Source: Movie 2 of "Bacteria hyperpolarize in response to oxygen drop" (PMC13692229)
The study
The authors change the oxygen supplied to aerobic bacteria in a gas-controlled chamber and follow membrane potential with fluorescent dyes, together with growth and cell size, by time-lapse microscopy.

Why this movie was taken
It is the phase-contrast view of Bacillus subtilis (NCIB3610 background) growing as a flat layer between a 3% agarose MSgg pad and glass at 30°C, imaged from below with a 40X objective. Single panel, no fluorescence; cells are dark on a grey background. The cells had about 4 h in air before the clock starts. Gas is air (about 21% oxygen) from 0 to 2 h, 1% oxygen from 2 to 4 h, then air again. The clock is in h:mm and runs from 0:00 to 6:00 in 13 frames, so about 30 min apart if evenly spaced. Scale bar 10 µm.

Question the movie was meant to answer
What happens, if anything, to the growth and appearance of the cells and microcolonies before, during and after the oxygen shift?

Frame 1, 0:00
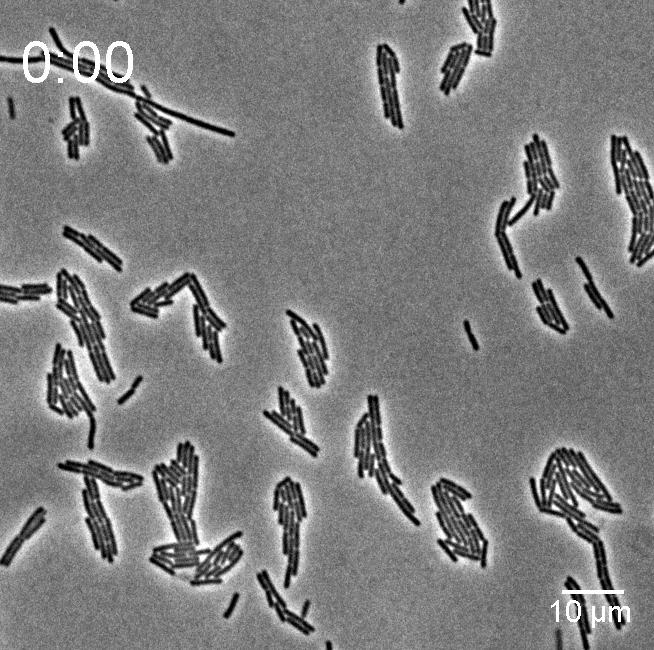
These are *Bacillus subtilis* rods, pressed into a single layer between glass and a nutrient pad that supplies glycerol and glutamate. Each cell elongates by inserting wall along its sides, then builds a septum at mid-cell. Daughters often stay joined end to end, so lineages buckle, fold and slide into side-by-side rafts. Growth here is expected to rely on respiration: the electron transport chain passes electrons to oxygen through terminal oxidases and pumps protons, maintaining the membrane potential that powers ATP synthesis and transport. The experiment will drop oxygen about twentyfold, then restore it. Since *Bacillus* oxidases, particularly cytochrome bd, can work at low oxygen, it is open whether 1% will slow growth, stop it or barely matter.

At the start, still in air, the population looks healthy and established. Most lineages are compact microcolonies of a few to a couple of dozen cells, consistent with several rounds of division during the preceding hours if each began from one or two founders. The rods are uniformly phase-dark, so their cytoplasm appears dense and intact, and pale gaps mark boundaries between sister cells. A few isolated cells have probably lagged or arrived late, and long filaments or unseparated chains lie among the rafts. Open space remains for expansion; growth rate needs later frames.

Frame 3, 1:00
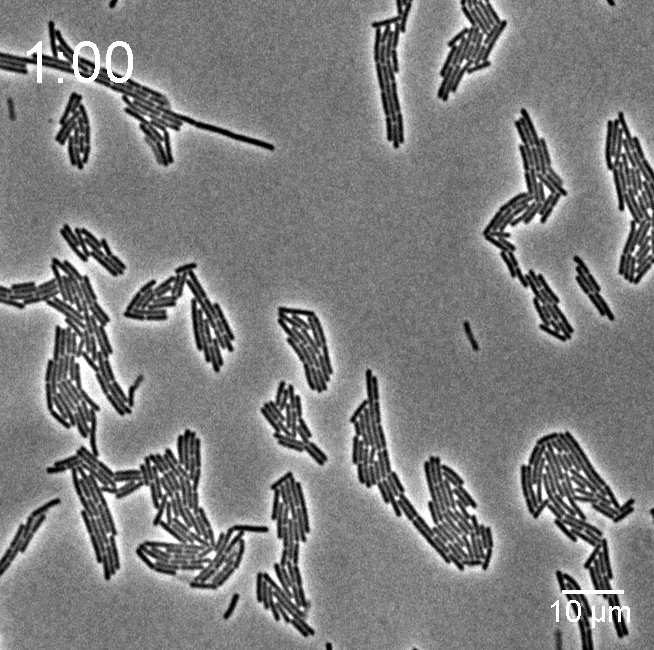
In air, the microcolonies keep growing, which sets the baseline for the oxygen drop. Most rafts have become longer and wider with new septa inside them, so elongation and division continue together; cell area rose by roughly 40-50% in the hour, a slow but steady rate for minimal medium at 30°C. Because the confined cells must push one another aside, joined lineages buckle: a bent chain beside one raft has folded into a sharp hinge of parallel rods, and several neighbouring colonies now touch. The long filament has advanced its free end by about 6 µm, through its own elongation, pushing from behind, or both.

A few solitary rods have scarcely changed length. Two of them are also turning paler while growing cells stay dark, so they are probably damaged and losing contents rather than simply late or dormant. One isolated pair is bent and paler where a growing raft has reached it, apparently displaced passively. These non-growers should be kept separate when judging the response to 1% oxygen.

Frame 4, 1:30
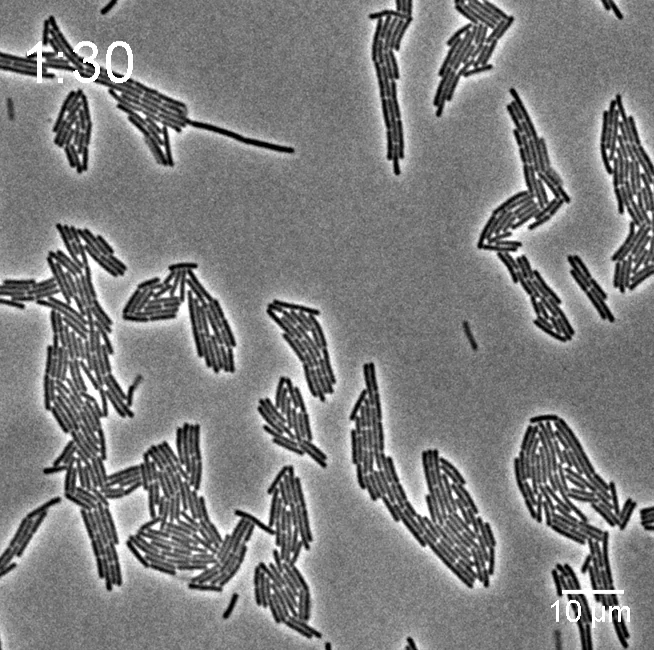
Still in air, the colonies keep growing at about the same pace: cell area rises by about a fifth in this half hour, and new pale septal gaps show that division keeps up with elongation. Much of the growth now goes into packing. Splayed rows have slid together into closed, spindle-shaped rafts, and two folded rafts have pressed together and filled most of the wedge between them. A neighbouring column has joined the raft above it and buckled near the junction, probably because its elongating cells can no longer push freely along their axis. A cell at one raft's edge has been swung around until it touches the next colony.

The long filament's tip advances about 3 µm and its exposed length increases, which favours its own elongation, with some pushing from behind still possible. The solitary rods and the bent pair still do not grow. Two of those rods keep fading, so isolated cells are losing contents even in air; a third stays dark. No growing colony shows lysis or widespread arrest, so the pre-shift baseline is sustained growth.

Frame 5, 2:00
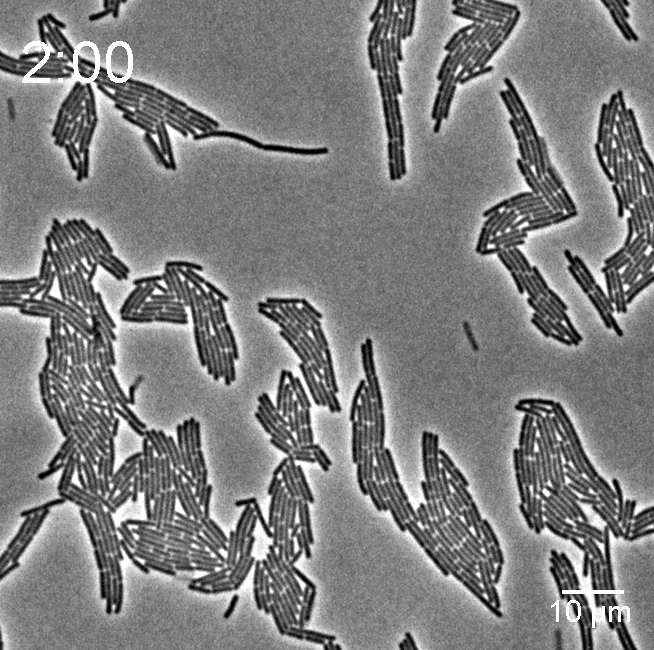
Air growth continues right up to the scheduled switch, so this frame closes the baseline: any effect of 1% oxygen can only show from here on. The colonies again gain roughly a fifth in half an hour, with new septal gaps throughout, so division still keeps pace with elongation.

Contact forces now shape much of the packing. The chain that had reached across to a neighbouring colony has folded into a sharp hinge, probably at a septum, where the joint between sister cells bends more easily than the rods. The short bridge between the two large colonies has also bowed and been squeezed as they close in. The filament's exposed part has lengthened by about 4 µm and curved while the adjoining raft advanced past its base, so elongation and pushing probably both contribute.

Two solitary rods have now lost about a third or more of their initial phase contrast without growing, so they are probably leaking contents or dying in air, well before the switch. The growing rafts show no widespread lysis. Increasing crowding could affect later growth independently of oxygen.

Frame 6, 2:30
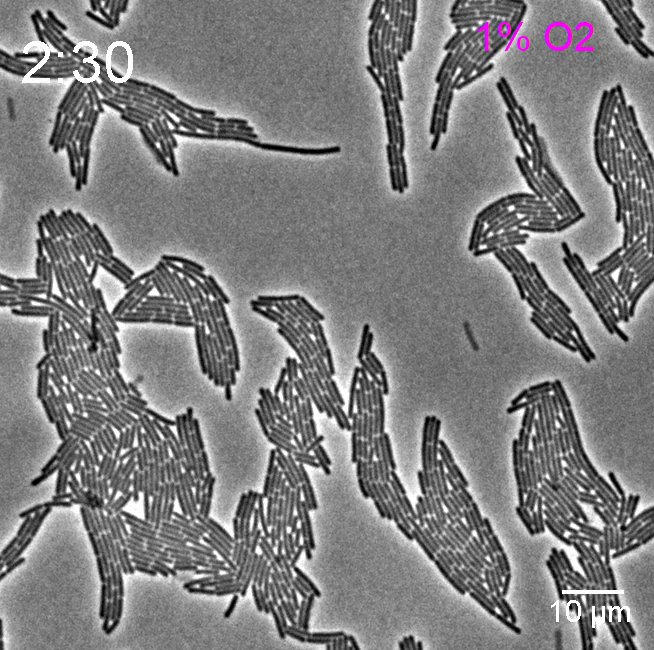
The cells kept growing through most of their first thirty minutes under 1% oxygen. Colony tips advance roughly 2-3 µm, and one well-bounded spindle-shaped colony gains just over a fifth in area, the same as in air; the field as a whole gains perhaps a tenth to a sixth, so a slowdown may be starting elsewhere. New septal gaps show division has continued. Phase contrast does not report energy, and continued growth does not mean the cells are unaffected: in the companion dye recording of this same field they are already about 2.5 times brighter than at 2:00. Oxygen probably fell during this interval while cells still had enough respiration, or enough reserve, to elongate.

Continued elongation closes gaps: the hinged chain is now absorbed between two colonies, and the large colonies beside it have merged. One colony's narrow tip has buckled, and a growing edge has overrun most of the pale bent pair, leaving a faint ghost. Two dark spots inside the largest mass probably mark cells squeezed over one another. The filament's tip advances about 2 µm, while raft cells extend along its base and shorten its exposed part.

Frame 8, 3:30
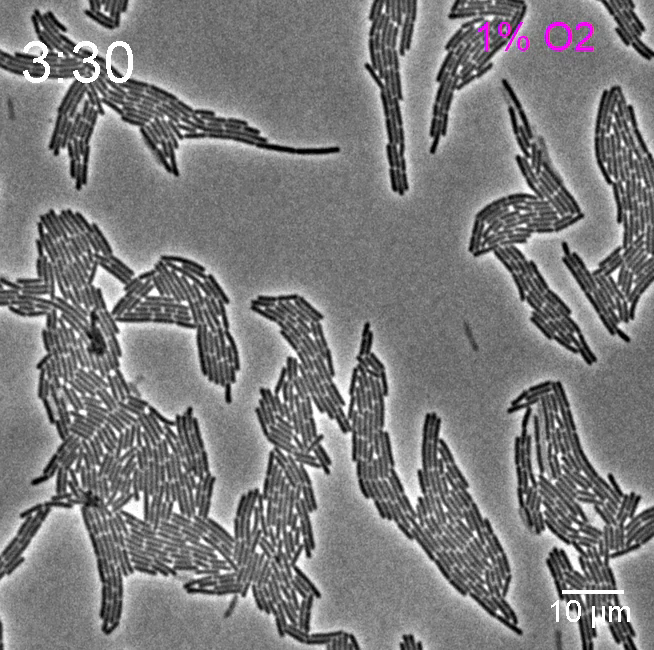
The population has stopped growing under 1% oxygen and has begun to lose cells. Cell area rose by less than 3% from 2:30 to 3:00, so the arrest set in close to 2:30, then fell by about 3-5% by 3:30. The filament's free tip did not advance in the hour, and most colony outlines moved by about half a micrometre or less, against 2-3 µm per half hour before. Tips facing open space stall along with crowded rafts, so crowding is unlikely to be the cause; the return to air will test nutrient depletion.

Respiration is probably too limited to fund wall and protein synthesis, though a regulated slowdown could look the same. Most cells stay phase-dark and intact. However, a few rods have dropped out near the tip of the hinged colony, where grey remnants lie alongside, a cell at the hooked raft's outer edge has faded, and a solitary rod beside the lower rafts has lost most of its contrast. The hooked raft's rows have also parted, from cell loss, slight shrinkage or relaxation of stored stress. Residual movement remains: raft cells creep about 1.5 µm along the filament's base.

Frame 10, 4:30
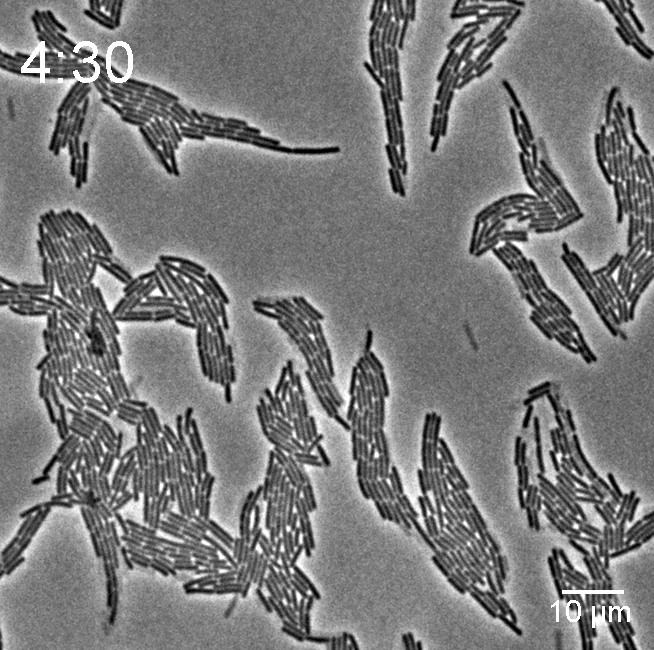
The arrest turns into widespread cell loss, and most of the pattern is set before air returns. By 4:00, still in 1% oxygen, rods have vanished from many rafts: the column below the largest mass has already thinned from about four files to two near its end, the hooked raft has lost inner and flank cells, and gaps open in the largest mass. By 4:30, half an hour after the switch back, losses have continued at a similar or slightly higher rate: the hooked raft loses much of its cap, and holes open inside the folded colonies. Faint smudges remain beside some gaps, so lysis is likelier than cells simply sliding apart, although shrinkage or detachment may contribute.

In *B. subtilis*, de-energisation is known to cause lysis through misregulated autolysins (PMC13749677), so energy failure is a plausible cause, but nothing here reports autolysin activity. Reoxygenation stress could add to it, yet it cannot explain the losses seen by 4:00.

Many rods stay dark and intact. The filament's tip has not moved, but raft cells along its base have advanced about 1.5 µm since 4:00, a possible first sign of regrowth. Oxygen has probably reached the cells: in the companion dye recording their signal falls about fourfold in this half hour. The remaining pause therefore looks more like recovery time inside the cells.

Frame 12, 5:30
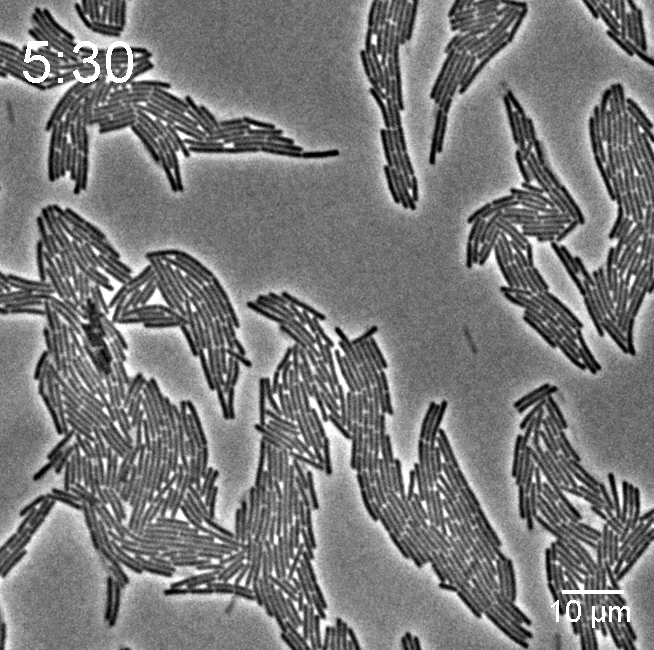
Back in air, the survivors have restarted growth after a lag. By 5:00, rods are lengthening and beginning to close the gaps, and cell area turns upward by about 2-7%, but many outer tips have barely advanced. Over the next half hour many tips move about 2 µm, the damaged folded colonies mostly refill, and neighbouring rafts join. Area gains roughly 4-12%, so the population as a whole is still growing at about half its earlier pace or less. Such regrowth on the same pad argues against nutrient exhaustion and supports oxygen limitation as the cause of the arrest. Restored respiration is probably again powering wall and protein synthesis; resetting of the membrane, repair and restarting of synthesis could all contribute to the lag.

Death overlaps the early recovery: by 5:00 the cell at one narrow column's tip has become a faint ghost, and rods along the hooked raft's outer flank have left smears. Fresh losses then look sparse. The upper part of the thinned column is not lost but bends into the edge of the growing mass above it, leaving its terminal pair of rods behind.

The filament's tip remains still while raft cells advance along its base, so it was a poor gauge of recovery. In the largest mass the dark overlap widens, probably as regrowing, crowded cells ride over one another.

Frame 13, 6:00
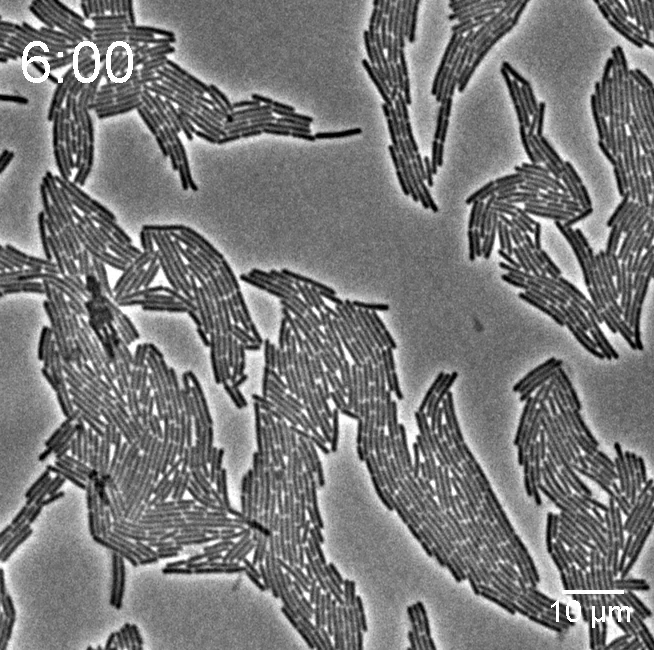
The survivors are growing steadily in air again, two hours after reoxygenation. Once a shared shift of about 3 µm across the field is discounted, several colony tips have advanced 2-3 µm, comparable with the pre-shift pace. Growth in area is still somewhat slower, about a tenth to a sixth in this half hour against a fifth before the shift, so recovery is strong but probably incomplete. The long projecting rod also moves about 3 µm and is more exposed, so it has probably recovered as well. Rods remain dark with new septal gaps, which fits respiration again supporting wall synthesis and division, though membrane potential is not reported by these phase images.

Growth now repairs and repacks the layer. Rods seal the split between neighbouring colonies in the centre, the hooked raft has largely refilled, and crowded cells re-form an overlap at a second place in the largest mass, where one had been visible during the low-oxygen period. I see no clear new lysis in the colonies, but the thinned column's terminal pair has not visibly lengthened.

Overall, 1% oxygen imposed a largely reversible arrest after a delay of about half an hour. Some cells died in low oxygen and others after air returned, so later losses cannot be assigned to one cause.

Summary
*B. subtilis* rods elongate, divide and often remain in chains, so confined lineages buckle and pack into rafts. Respiration is expected to power this growth through the proton-motive force. From 0:00 to 2:00 in air, rafts grew steadily, by about a fifth per half hour, and neighbouring colonies touched and fused; a couple of isolated rods faded without growing. Growth continued to 2:30, soon after the switch to 1% oxygen, then stopped almost at once: area rose by less than 3% from 2:30 to 3:00. Cell loss began by 3:30 and was widespread by 4:00, still in low oxygen. It continued after air returned, so by 4:30 holes had opened in several colonies, probably through lysis. Survivors were lengthening again by 5:00, though many outer tips lagged. Many tips were advancing again by 5:30 while total area still grew at half the earlier rate or less, and by 6:00 most holes had refilled, the central rafts had fused and area gained a tenth to a sixth per half hour.

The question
The movie answers clearly for growth: it continues in air, stalls after about half an hour in 1% oxygen and resumes after a lag in air (compare 1:30, 2:30, 4:30 and 6:00). Stalling at free tips and regrowth on the same pad argue against crowding and nutrient exhaustion as causes. For appearance, the answer is also visible: compact rafts become gapped between 3:30 and 4:30, then refill by 6:00. The cause of cell loss is only partly answered: it starts in low oxygen, so reoxygenation cannot be the only cause. A companion dye recording of the same field brightens about 2.5-fold by 2:30, peaks near 3.4-fold and falls about fourfold by 4:30. Cells therefore respond within half an hour of each switch, and slow gas exchange alone is an unlikely reason for the growth lag. The dye is presumably the membrane-potential reporter, but its identity, and so the direction of any potential change, is not given. This is one field, without a constant-air control or local oxygen readings, so the mechanism and exact lags remain open.

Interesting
1. Cell loss is patchy. At 4:30 the hooked raft is badly depleted, while a nearby spindle-shaped colony loses about an eighth of its area, from scattered cells and perhaps shrinkage. Lineage state, such as autolysin expression or chaining, or local mechanics could set survival. I am confident of the pattern, but not its cause. Lineage tracking with a dead-cell dye and *lytC*/*lytF* mutants would test it.

2. Losses are about as large in the last half hour of 1% oxygen as in the first half hour of air. De-energised *B. subtilis* is known to lyse through misregulated autolysins (PMC13749677), and reoxygenation could add oxidative damage. I am confident that loss starts before air returns, but not of either mechanism. Holding cells at 1% beyond 4:00, varying the return rate and using catalase mutants or a peroxide reporter would separate them.

3. A dark overlap appears in the largest mass by 2:30, barely changes during arrest and widens by 6:00. Growth pressure may push cells into a second layer. The same spot is extra bright in the companion dye recording, as stacked cells should be. I am fairly confident; 3D imaging and varied pad stiffness would test it.

